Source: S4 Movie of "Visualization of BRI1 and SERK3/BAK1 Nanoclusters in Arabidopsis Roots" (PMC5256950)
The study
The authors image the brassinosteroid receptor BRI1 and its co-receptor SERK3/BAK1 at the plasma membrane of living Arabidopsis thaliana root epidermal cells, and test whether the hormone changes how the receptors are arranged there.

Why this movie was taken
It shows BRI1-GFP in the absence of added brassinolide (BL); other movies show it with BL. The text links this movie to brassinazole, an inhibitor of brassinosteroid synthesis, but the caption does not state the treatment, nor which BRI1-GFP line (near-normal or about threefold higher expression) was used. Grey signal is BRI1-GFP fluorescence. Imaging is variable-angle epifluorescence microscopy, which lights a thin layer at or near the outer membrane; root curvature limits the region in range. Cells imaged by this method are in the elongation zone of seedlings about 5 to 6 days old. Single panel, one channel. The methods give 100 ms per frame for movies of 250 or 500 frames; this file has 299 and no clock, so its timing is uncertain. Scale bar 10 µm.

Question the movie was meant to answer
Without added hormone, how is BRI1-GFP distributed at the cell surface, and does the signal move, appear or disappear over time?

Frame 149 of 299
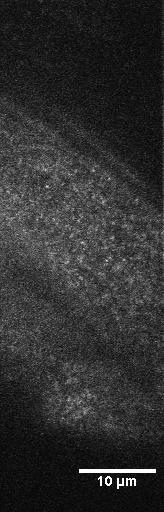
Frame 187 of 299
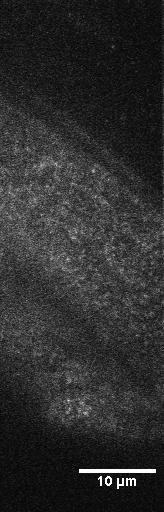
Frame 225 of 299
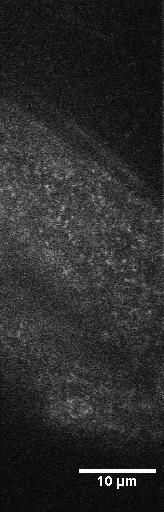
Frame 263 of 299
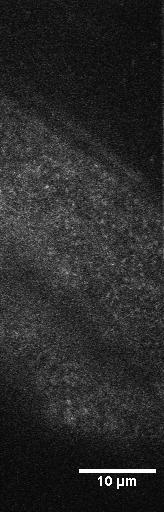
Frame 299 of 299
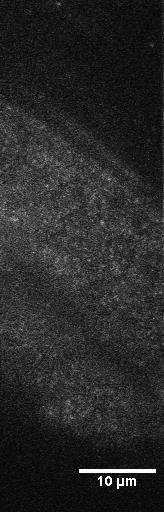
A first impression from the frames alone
BRI1 puncta seem to return to the same fixed site after dark gaps. Seen in sampled frames: a compact punctum lies at nearly the same place at 137, 145 and 154, again near 230 and 247, and is among the brightest in the cell at 256, then at 281 and 290. A second site roughly 2 µm away shows signal near 149, 222, 230 and 239. The notes treat such puncta as single lifetimes that end. Reappearance at one place would instead suggest a lasting site that empties and refills, for example a nanodomain, a recurrent endocytic or exocytic site, or an ER-plasma membrane contact. A bright reading at 256, after much of the cell's light has bleached, would need newly arrived unbleached receptor, or a particle. Positions were judged by eye from sparse frames in a dense field, so chance coincidence is the main rival.

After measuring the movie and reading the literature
Receptor spot stays put; no dark gaps
A bright spot of the plant steroid-hormone receptor that seemed to vanish and return at one place is in fact lit throughout the whole recording, dimming and brightening without emptying, in line with the paper's own description of static receptor clusters.

The proposal was a membrane site that empties and refills with BRI1. What cannot be settled here comes first: there is no second marker, so neither the spot's identity nor the cause of its flicker is testable.

The position is right. In 10 of 13 frames examined the peak lies within about a pixel (0.13 µm), with drift under 0.3 px. The emptying is wrong. The spot is lit in 29 of 29 ten-frame bins, and only one or two frames in a row look dim. The proposed gap 155-221 is as bright on average (38) as frames 1-136 (36), though it includes a dip to about 30. The dark gaps came from viewing about every eighth noisy frame. The same measure does find emptying elsewhere: two nearby puncta fall to zero, one rises from zero. The second site shows one rise peaking near frame 228 and loss by about 260; its visit at 149 is at noise level. The flash at 256 is a single frame under 3 SD from its neighbours, and frame 67 is nearly as bright.

Do other sites refill? After dark gaps of 50 or 80 frames, returns in this movie are 34 of 205 (32.6 expected) and 31 of 234 (44.3 expected), and 0 of 6 movies show an excess. Against my reading, gaps of 20-40 frames do show one here (42 against 23.8 at 20 frames, z 4.3). It also appears in ER and SERK3 movies and fades with longer gaps, so I infer blinking or dim persisting spots, but brief refilling is not excluded. The time-reversed test gave an unexplained excess in S2 (all). Injected controls show that ten strong returning sites would be seen at 50 frames, while five strong or twenty half-strength ones could be missed.

What remains is a fixed, lasting spot fluctuating more than noise. In this movie 74 of 303 sites are lit over 90% of the time. The flicker is not shared among the 25 brightest puncta, which argues against focus change. This spot's contrast rises 36% while its surround fades 37%, allowing slow gain in place, but it is one selected spot and puncta as a group show no net gain. An autofluorescent particle or docked endosome is not excluded.

The source paper calls these nanoclusters largely immobile, BRI1 static in its movies, and cites this movie for the few that vanish. A cotyledon study shows BRI1 cluster kymographs, with some appearing and disappearing. The finding is ordinary: a persistent nanocluster, sampled sparsely through noise.

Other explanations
1. Site that empties and refills. For A, against: no dark bin in 29 (about 3%). Other sites: returns in S4 after gaps of 20, 30, 40, 50, 80 frames are 42 vs 23.8 expected (z 4.3), 36 vs 24.7 (2.6), 39 vs 27.8 (2.4), 34 vs 32.6 (0.3), 31 vs 44.3 (-2.4). So short gaps show a real statistical excess, against my reading; it fades at 50 frames and also occurs in ER and SERK3 movies (20-frame z 2.3 and 3.1). Short-gap darkness is poorly measured, so blinking or a dim persisting spot would give it; I cannot separate these from brief refilling. Events overlap, so z is optimistic. Sensitivity at 50 frames (three seeds each): 20 strong injected sites z 4.6-5.6, 10 strong z 2.3-3.3, 5 strong 0.9-1.8; 20 half-strength only 1.3-2.4. A few or dim returning sites would be missed.
2. Chance coincidence of separate puncta. Against for A: continuous kymograph band. Likely for B at 149.
3. New unbleached receptor at 256. One frame, z 2.95, the maximum of 299: noise suffices. Slow net gain remains possible; puncta as a group show none (top 40 keep 0.71 of contrast vs 0.64 for surround).
4. Fixed camera spot. Against: 3-4 px wide, moves 1-2 px. Same pixel in other movies: dark in S2 and S5, unremarkable in S6, but raised in S1 (14, cell SD 4.3) and slightly in S3 (5.4, SD 3.3); crop offsets unknown, so not decisive. About 3%.
5. Autofluorescent particle or docked endosome. Untagged Col-0 shows sparse puncta (S4 Fig); not excluded, about 15%. It also gives a lasting spot.

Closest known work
Nearest: PMC5256950 (source, opened): static nanoclusters in this very movie, few disappearing; differs only in showing no single-spot trace or return test. PMC5383397 (opened, passages): FLS2- and BRI1-GFP clusters by VAEM in cotyledons, kymographs at 0.5 s over 250 frames, clusters rather immobile, some suddenly appear or disappear; other tissue, and no same-site return test in the passages read. PMC10329380 (opened, passages): kymograph dwell-time method for AtRGS1 and remorin; no BRI1 site reuse found. PMC5401915 (opened, passages): TIRF of plant endocytosis; my hotspot and recurrence terms found nothing. PMC6601011 (search abstract only): wall-constrained clusters. Left as new: only a measured trace of one spot; no new biology.

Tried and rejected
Drift, duplicate frames, saturation as causes. Shared focus or lamp flicker. Loose return test with a cell-wide null (41% vs 20% in S4, excess in all six movies): null not matched for neighbourhood or gap depth. Static-plus-noise simulation: no qualifying events, uninformative. Time-reversed test: S4 z 1.5 and 1.1 for 30 and 50 frames, but S2 4.0 and 2.3; S2 is strongly bleached and the reversed null is not corrected for that, so it is unexplained and counted against a clean null. Discs of radius 1.55 and 3.1 px at A also never reach zero (10-frame minimum 31.7 and 13.9). My first report said no movie shows a clear excess; that holds only for gaps of 50 frames or more in forward time. Clock of the 299-frame file is uncertain, so results are in frames.

